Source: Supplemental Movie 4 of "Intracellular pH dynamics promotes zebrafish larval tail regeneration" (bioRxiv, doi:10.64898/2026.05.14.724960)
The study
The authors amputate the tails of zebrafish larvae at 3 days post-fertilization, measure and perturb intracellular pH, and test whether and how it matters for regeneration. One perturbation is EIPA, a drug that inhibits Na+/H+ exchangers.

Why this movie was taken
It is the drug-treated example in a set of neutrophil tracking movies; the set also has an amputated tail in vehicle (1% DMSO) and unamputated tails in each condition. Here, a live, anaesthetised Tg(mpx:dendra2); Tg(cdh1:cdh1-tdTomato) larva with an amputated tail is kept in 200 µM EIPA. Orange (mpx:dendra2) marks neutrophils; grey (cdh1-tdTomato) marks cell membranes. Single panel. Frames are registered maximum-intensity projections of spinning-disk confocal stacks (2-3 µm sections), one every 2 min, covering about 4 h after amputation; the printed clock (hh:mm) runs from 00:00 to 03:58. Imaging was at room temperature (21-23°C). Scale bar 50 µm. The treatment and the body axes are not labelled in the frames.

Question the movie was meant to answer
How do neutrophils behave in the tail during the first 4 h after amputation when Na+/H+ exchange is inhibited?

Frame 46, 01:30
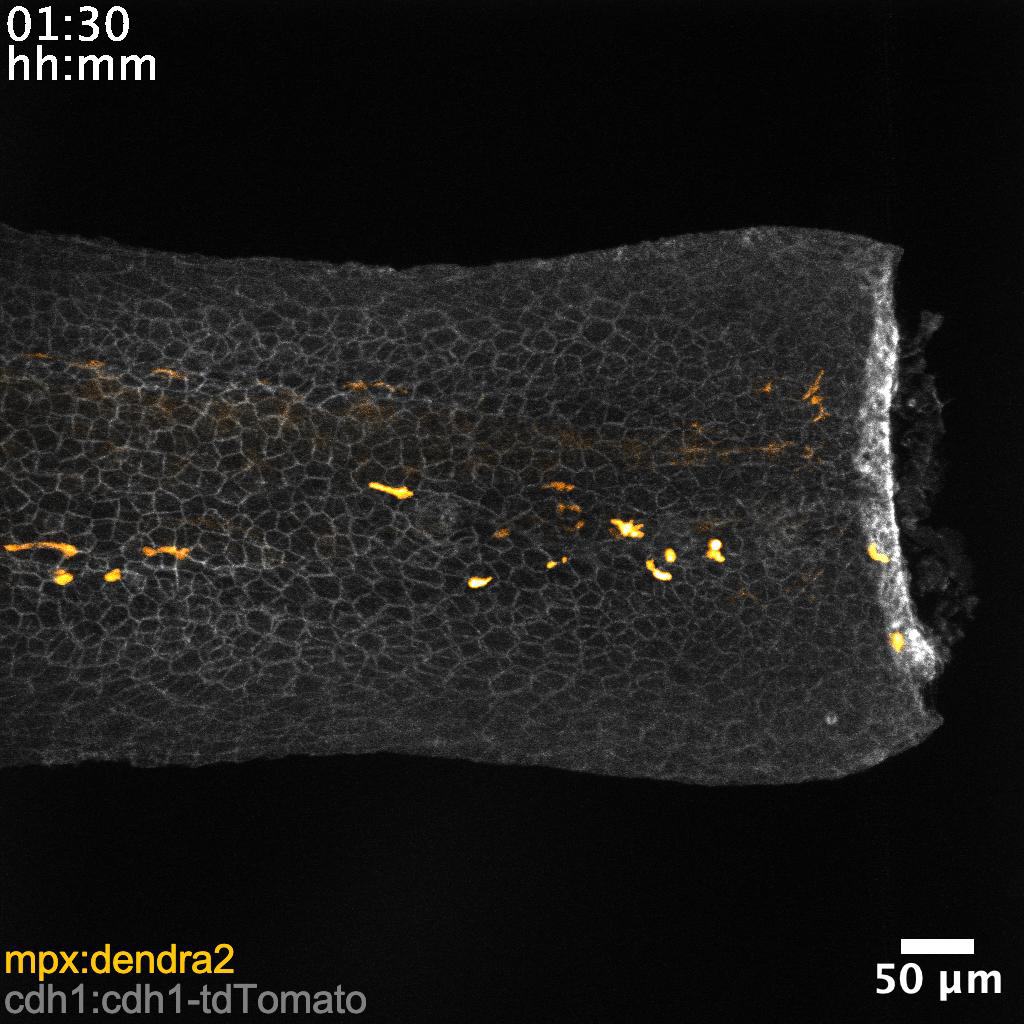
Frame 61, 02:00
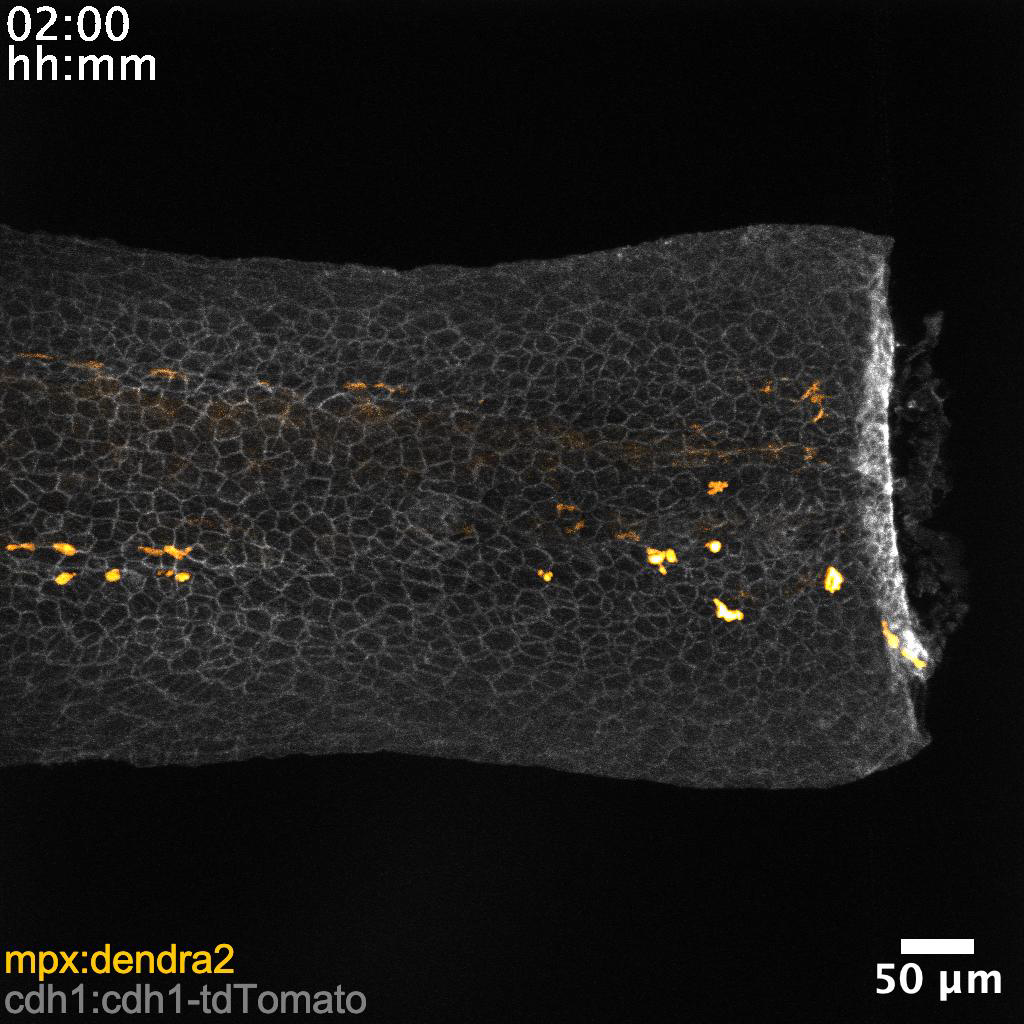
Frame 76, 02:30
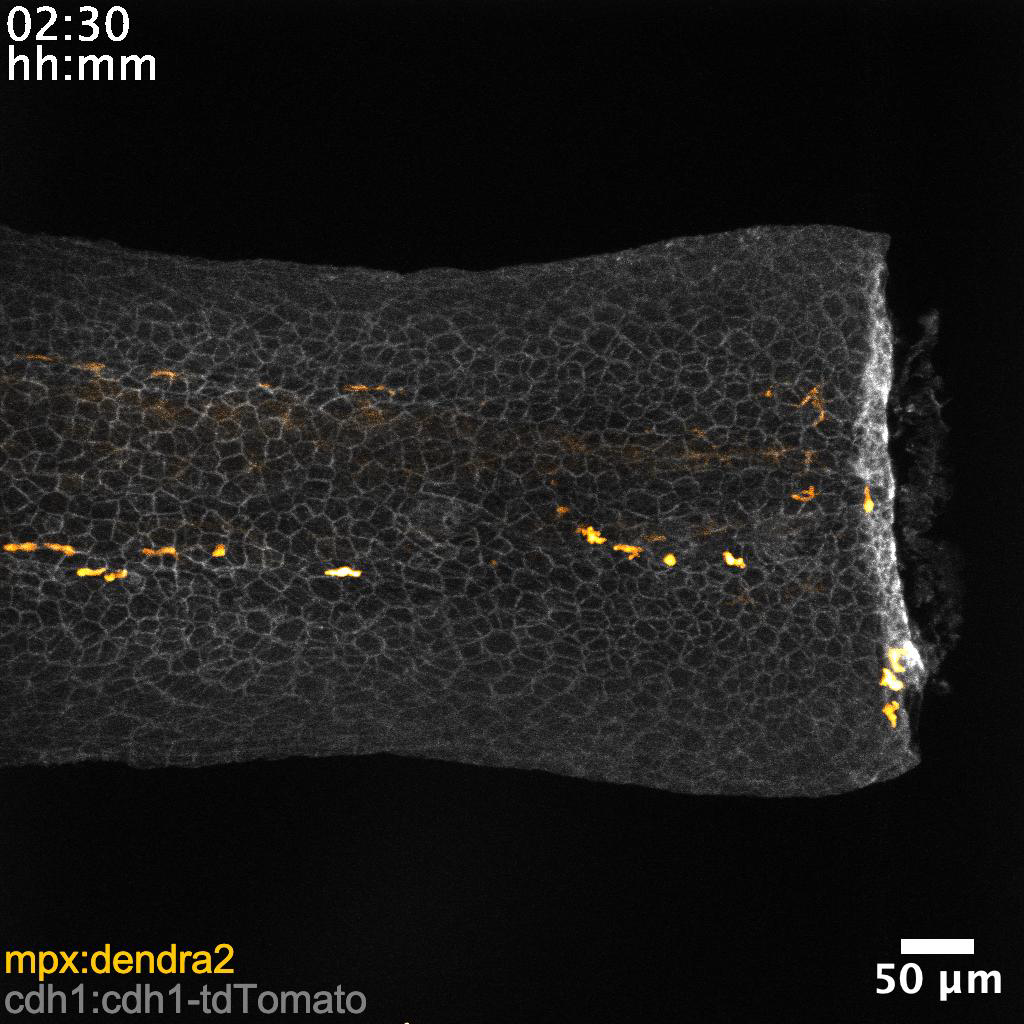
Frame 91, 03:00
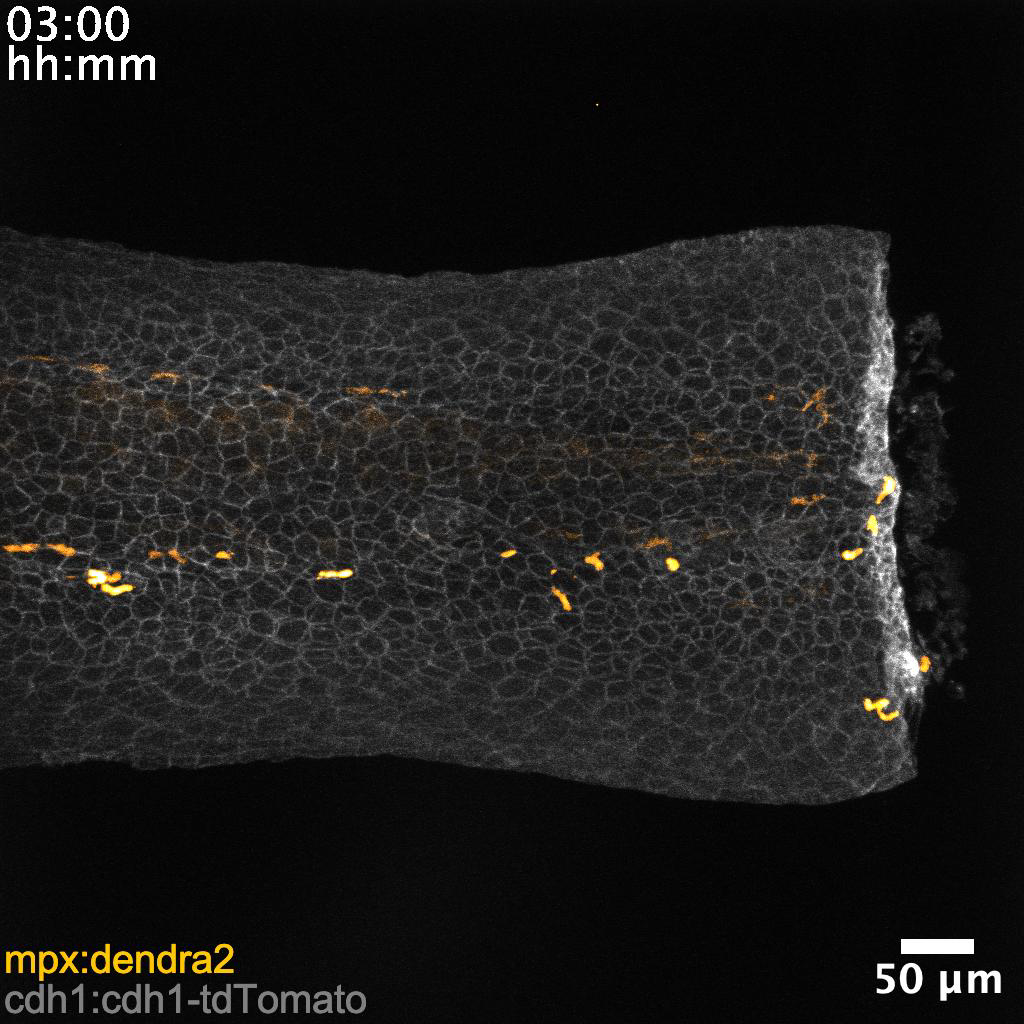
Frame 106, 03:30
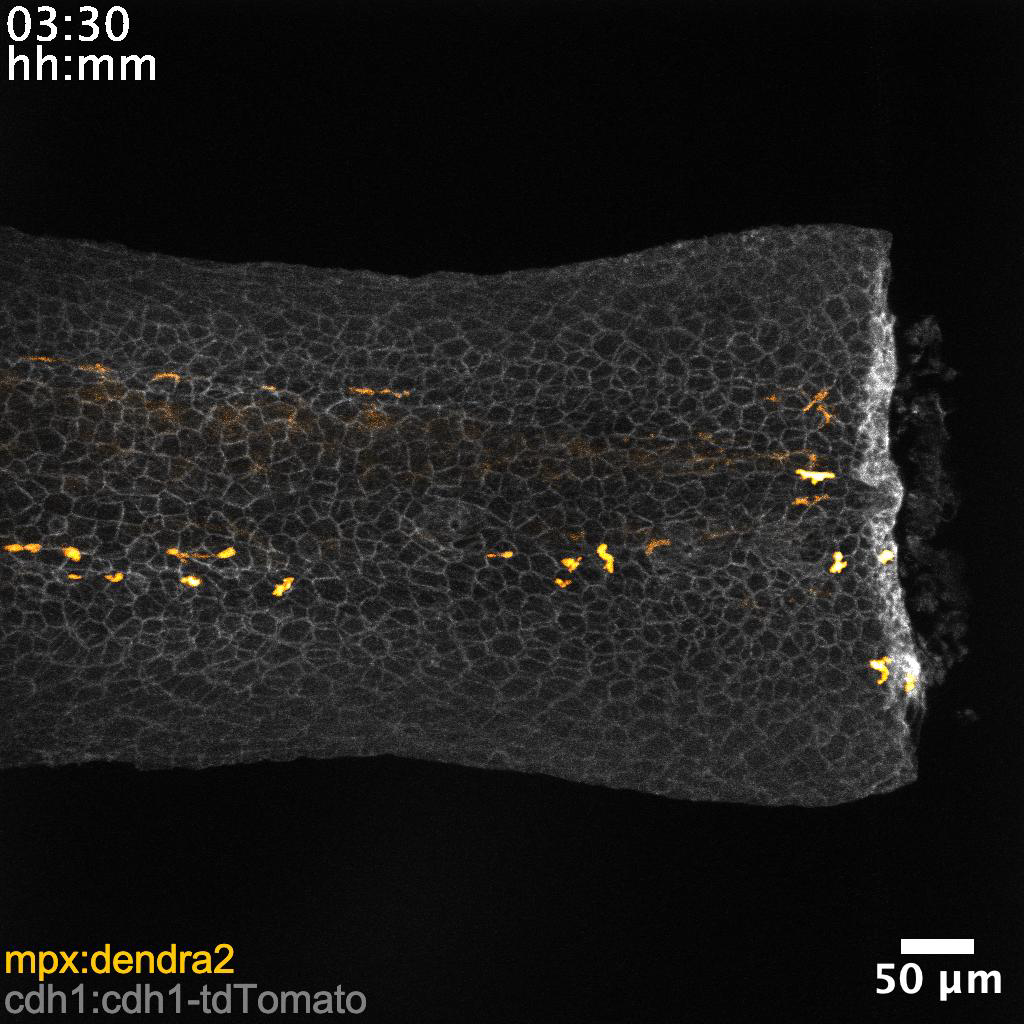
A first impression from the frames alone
A dim neutrophil creeps toward the stump, then parks short of the wound for about 90 min. Seen: a dim mpx body behind the cluster (about 01:14) advances roughly 180 µm in slow stages. By about 02:28 it stops around 45 µm behind the margin, and it stays there, reshaping only slightly, to 03:58. The notes record its advances but not the long stop, and it is not among the five cells counted at the wound. Once parked, it resembles the older dim signals near the stump, which weakens the reading that all of those are autofluorescence. Inference: neutrophils in deeper tissue (muscle, notochord sheath) may be recruited to a different stopping boundary than those in the fin, perhaps the edge of damaged deep tissue or a mechanical barrier. A wound count made only at the Cdh1 rim would miss such cells.

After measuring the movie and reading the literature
A faint neutrophil parks just behind the wound
In one drug-treated fish larva, a single faint immune cell travelled about 200 micrometres along the middle of the tail towards the cut, stopped a few cell widths short of it and stayed for the last hour and a half; why it stopped is not known, and no cell in the one untreated larva did quite the same.

The tests that would decide the reader's explanation could not be run: the movie is a projection, so depth is unknown, and there is no notochord or macrophage marker. The one available control does not reproduce the full behaviour.

Neutrophils at an amputated larval tail are usually followed to the cut edge. Here one faint cell stops short. That much is secure, in 1 cell of 1 larva. It emerges near the distal neutrophil cluster, waits, then moves 206 µm towards the cut in runs and pauses, with a fastest run of 4.9 µm/min. From 02:30 to 03:58 it is displaced only 8 µm. Its centre lies 33-56 µm behind the inner face of the rim and 55-65 µm behind the outer face, depending on how the rim is drawn. The site was empty before it came, and backward and independent tracking agree, so it did not swap with a fixed glowing body. It reshapes while parked. Its exact front is blurred by video compression.

The reader proposed that deep-tissue neutrophils obey a different stopping boundary. The cell does park level with a slight bulge of the rim, where cut notochord would extrude, but this anatomy is inferred. A bright cell passes 16-20 µm to one side of it; it does not cross its centre, so it says little about a barrier. Faintness may mean depth, weak expression or another cell type.

The vehicle movie gives a mixed answer. One bright cell stays in place for 116 min, about 139 µm behind the rim, so long stops need neither EIPA nor faintness. Another sits at the neck of the bead, but it is at the rim and is not a cell that stopped short. In a census of objects that stay put for at least 40 min, 1 of 9 residences in EIPA and 0 of 10 in DMSO had moved over 100 µm from their parking place. These totals include fixed bodies and fragments, and one larva per condition cannot test a drug effect.

The reader also argued that the parked cell makes the older faint bodies less likely to be autofluorescence. The evidence leans the other way: a fixed dorsal body keeps its pattern better (lag-1 correlation 0.97 against 0.78), and a faint dorsal row is visible before amputation.

The paper reports arrival fractions near 0.2 in both groups and slower movement in EIPA, without singling out this cell in what I read. The nearest opened paper, PMC7917198, already shows neutrophils that do not arrive. I call this a verified single-cell case of stopping near a wound; the axial boundary remains an untested idea.

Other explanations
1. Deep cell held at a deeper stopping boundary (reader): for, dim, axial path, stops level with the bulge; against, depth cannot be measured in a projection, and 1 cell cannot define a boundary. A bright cell moves past about 16-20 µm to one side of it (frames 106 and 116) and their outlines merge in frame 117, but it does not cross its centre, so this neither supports nor excludes a barrier. About 0.2. 
2. Mpx-low macrophage: for, dim, ring-shaped, long stay; against, runs at 4.9 µm/min, no macrophage marker, and no opened paper established mpx-low macrophages here. About 0.15. 
3. EIPA slowing or arrest: for, the paper finds lower speed, and the only long-range run-then-park is in EIPA; against, neighbours keep moving and a DMSO cell also stops for 116 min. One larva each cannot decide. About 0.1. 
4. Swap onto a fixed autofluorescent body: rejected, the site was empty. Below 0.02.

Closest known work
Nearest: PMC7917198 (opened, passages). Distance-to-wound tracks after 3 dpf tail wounding; 84% of 25 distant wild-type sibling neutrophils arrive within 20 µm in the window, so some do not. Same: cells that do not arrive. Differs: no parking or depth analysis in the passages read. 
PMC4073276 (opened, passages): leukocytes gather around an infected notochord but do not enter early. Same: possible sheath barrier. Differs: infection, no amputation. 
PMC7604347 (opened, passages): migration on vessel surfaces; its mpx+ mpeg1+ cells are judged neutrophils, not macrophages, and macrophages are slower and more meandering. It does not support a macrophage identity here. 
PMC6167316 (opened, passages): bead extrusion after tail excision; anatomy only. 
PMC6684839 (search hit only): CXCL12/CXCR4 retention. 
Left as new: one axial cell that runs about 200 µm and then parks short of the rim, n=1.

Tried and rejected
Swap onto a fixed body: rejected. Repeated frames: rejected. Codec-only stopping edge: clips colour, but cannot create the arrival. Brightness as a depth proxy: broad, overlapping distributions, not usable. Pre-amputation test of fixed dim bodies by threshold: failed, the threshold did not recover faint colour, though a dorsal row is visible by eye before amputation. My earlier readings that were wrong and are withdrawn: that a bright cell crossed the same spot (it passed 16-20 µm to one side), that the DMSO neck cell parked 10-20 µm short of the rim (it is at the rim), and that PMC7604347 supports a macrophage identity (it says neutrophils). A dim DMSO body at (756,427) could not be shown to have arrived; the two DMSO track windows at that place travel at most 54 µm.

